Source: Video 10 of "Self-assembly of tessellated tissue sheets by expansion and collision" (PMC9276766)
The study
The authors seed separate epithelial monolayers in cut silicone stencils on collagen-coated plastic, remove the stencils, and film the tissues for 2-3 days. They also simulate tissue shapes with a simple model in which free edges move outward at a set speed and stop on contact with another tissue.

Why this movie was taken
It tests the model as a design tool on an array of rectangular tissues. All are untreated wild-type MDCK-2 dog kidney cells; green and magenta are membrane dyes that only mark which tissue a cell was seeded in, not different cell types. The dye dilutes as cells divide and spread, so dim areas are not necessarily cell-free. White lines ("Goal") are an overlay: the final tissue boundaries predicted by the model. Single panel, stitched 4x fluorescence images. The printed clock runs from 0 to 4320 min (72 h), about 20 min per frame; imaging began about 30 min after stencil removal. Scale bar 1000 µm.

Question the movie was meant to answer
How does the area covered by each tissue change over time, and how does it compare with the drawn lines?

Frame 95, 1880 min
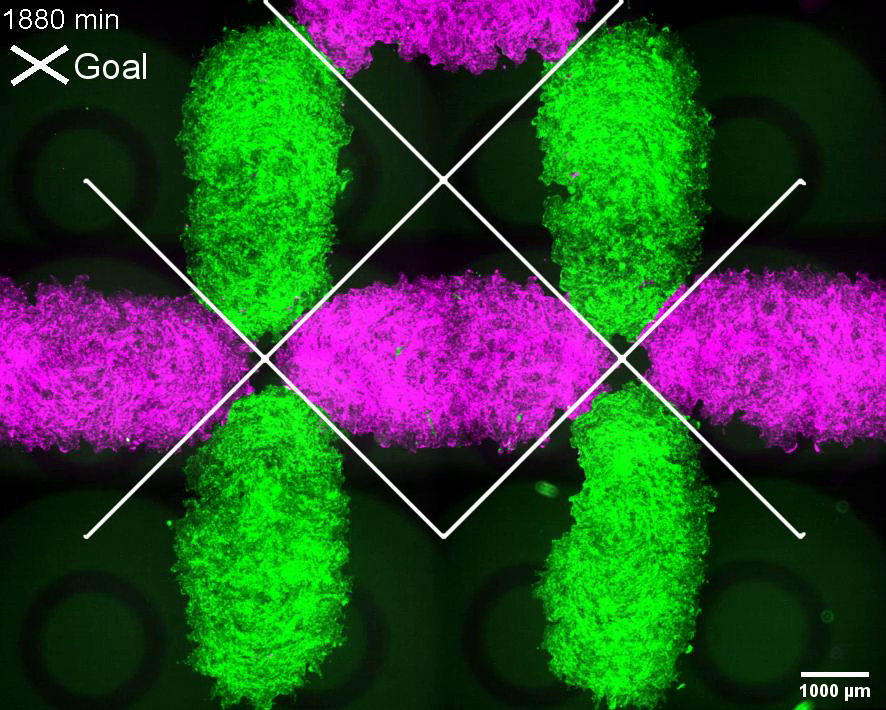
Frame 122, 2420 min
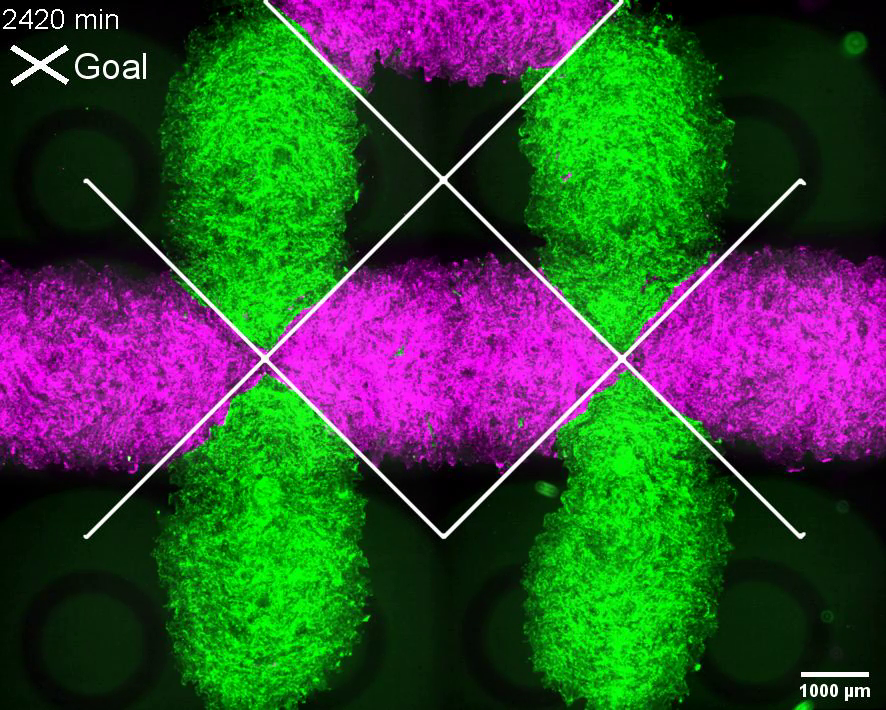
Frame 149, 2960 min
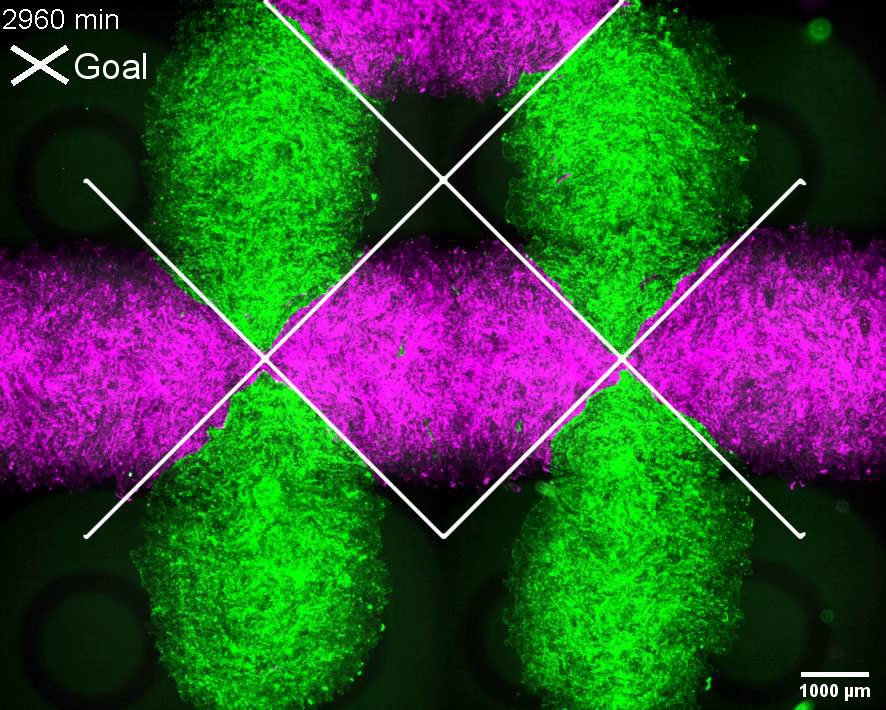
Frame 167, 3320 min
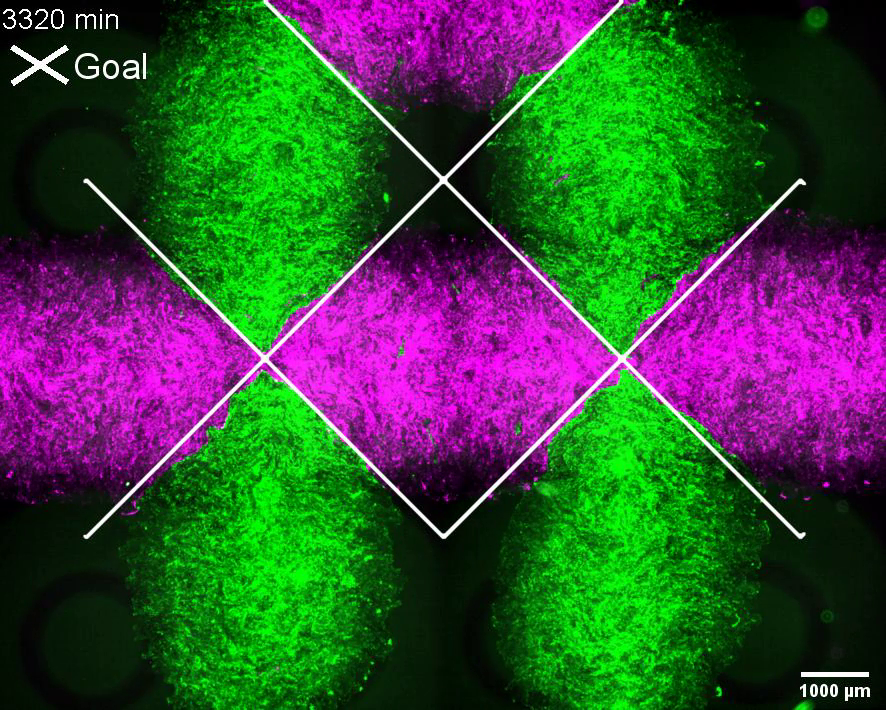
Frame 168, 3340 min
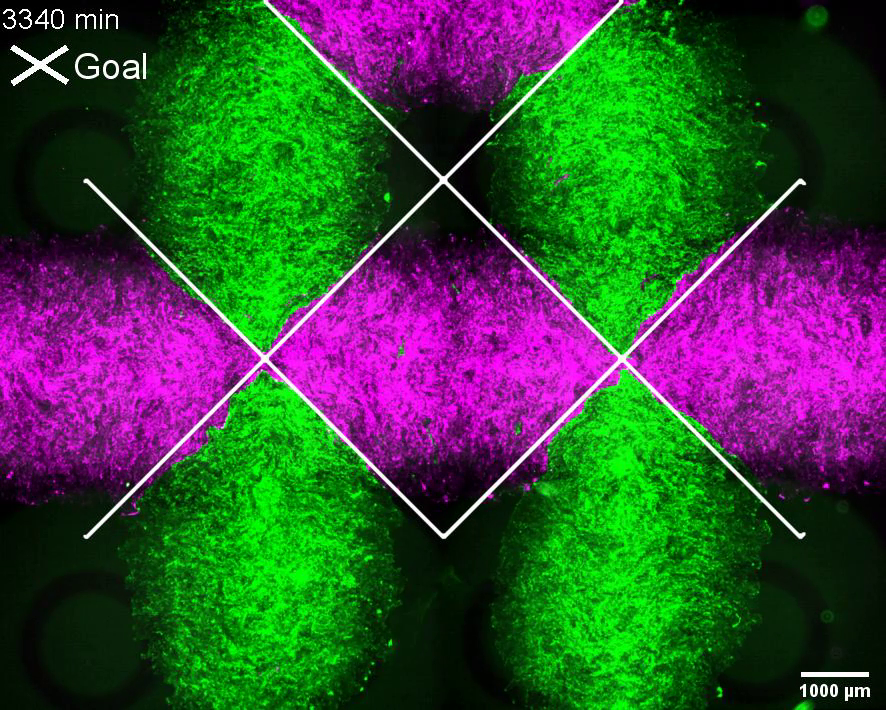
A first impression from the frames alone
A narrow rim seems to produce nearly all late territory, while cells just behind it are left in place. Seen by eye on the contact sheets: a foreign-dye streak lies roughly 0.3 mm behind the upper front near 1880 min and barely moves after about 2400 min, while the front continues to the far corner. The streak ends roughly 1.5 mm behind it. Inference: the late triangle was built by descendants and spread cells of a rim only a few hundred micrometres wide, not by material flowing from the core. Because the triangle narrows, this is perhaps a 2-3 fold rise in rim area over about 40 h, which division at typical MDCK rates could supply. This localises the growth source more tightly than the core slowdown alone and fits the dye-poor margin.

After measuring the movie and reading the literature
Late ground came from a thin tissue edge
In one spreading sheet of kidney cells, nearly all the traceable ground gained in the last 40 hours was filled by tissue that began within about 0.3-0.4 mm of the edge, although cells behind that edge went on expanding too.

Two parts of the first reading are not established. Growth is not confined to the rim, and division was not measured. What holds is narrower: late ground was occupied by tissue that began near the edge.

The central magenta tissue carries a few green cells that act as accidental fate markers. The upper group is one persistent object that first travels with the tissue, then slows and lengthens in place. At 31 h it lies about 0.32 mm behind the front. It moves only about 0.10 mm more while the front goes on, ending roughly 1.3-1.5 mm ahead. Of four marked groups, two fit cleanly. A lower one fits partly, moving about 0.3 mm with a small leading piece crossing the old front; the central one is uninformative.

Following all visible texture gives a broader test. Traced backwards, 96.5% of 1,917 new-ground pixels on the upper side and 80.4% of 1,830 on the lower side began within 0.29 mm of the 31 h front, and over 98% on both within 0.37 mm. Some 7-10% land outside the old tissue, which is error, and the dim tip is mostly untracked. Dye ahead of the streak-depth line does not rise.

Growth is graded. Upper-side area roughly doubled in the outer 0.3 mm, rose about 1.5-fold at 0.44-0.59 mm and 1.1-fold beyond 0.8 mm; the outermost lower band gained only 1.2-fold. Tracked bands ahead of the streak hold about 60% of the gain. The same measurement finds the interior expanding faster before about 25 h, so it can see interior growth when present.

Four edges in three other movies show a shallow origin: 0.35 and 0.47 mm in Video 2, about 0.4 mm in Video 9, and one foreign streak in Video 11 that stays out of the new wedge. Video 11 also speaks against the growth reading: its tracked front bands shrank, with roughly flat counts, while the bands behind gained cells. It is an escape event with locally faster cells. Cells left behind its front are small, which argues against pure stretching, but the balance is open.

The source says edge cells spread and divide more and plots fast edges around a slow, dense interior. PMC7498264 reports a ~500 µm fast edge zone, cycling boundaries and core arrest near 30 h. This is a new case of that known behaviour. A photoconverted stripe with a cell-cycle reporter would settle the rest.

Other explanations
1. Uniform growth. For: the narrowing corner alone makes the origin look shallow. Against: scaling the half-height about twofold along the midline would carry the streak to about y 229, but it stopped at 290; late area gain falls with depth on both sides. That is a one-dimensional comparison; a full two-dimensional uniform-growth model was not run. Likelihood 0.06.
2. Core cells pass forward. For: the lower group's leading piece crosses the old front. Against: that piece began inside the outer 0.3 mm; traced material stays ordered and dye ahead does not rise. Dye-poor cells passing unseen are not strictly excluded. Likelihood 0.04.
3. Debris or artefact. For: the streak becomes nearly still. Against: it earlier moved about 0.5 mm with the tissue and lengthens. Likelihood 0.02.
4. Spreading rather than division. For: the paper says edge cells are more spread as well as dividing more; the Video 11 front-band counts are roughly flat. Against: tissue left behind the front in Video 11 has cells of ~245-380 µm² compared with ~440-550 in the earlier rim. Not settled; 0.3 as main source.
5. Side contact, not crowding, slows the streak. For: green contacts form as it slows. Against: shallow origin also holds at free edges in Videos 2 and 9. Not separable here; 0.3 as a partial cause.

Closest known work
PMC7498264 (Heinrich 2020, same laboratory; opened, passages read) is the nearest. Same: steady edge speed, a ~500 µm zone of fast outward motion, rapidly cycling boundary, dense slow cores that arrest near 30 h in large tissues, edge and interior described as decoupled. Differs: free circles and ellipses with FUCCI, fixed-frame radial averages over 46 h. What is left as new: tracing material into a corner being closed by neighbours, and the 0.3-0.4 mm origin depth there.
PMC9276766 (source; opened): Fig. 2e,f and edge dye dilution, as above.
PMC7174381 (model of contact-inhibited colonies; search opening only, not opened): boundary at constant speed set by motility; a model, not tracing.
PMC9490332 (chick edge cells; search opening only, not opened): a narrow rim spreads a sheet; different system, by crawling.

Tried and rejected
Fixed-threshold front finding fails late because dye is dim; the final front is by eye. Wedge totals in a check mix empty ground and line pixels, so depth bands were used for area. Two scripts printed no numbers and were rerun as a check. Video 11 band counts do not settle division against spreading. The dim tip near the corner is largely untracked, and 7-10% of back-traced pixels land outside the old tissue. The early-phase control may be exaggerated, because flow underestimates motion near the edge. No direct published fate map of the rim was found, which is limited evidence. Not possible here: photoconversion, nuclear counts, cell-cycle state.

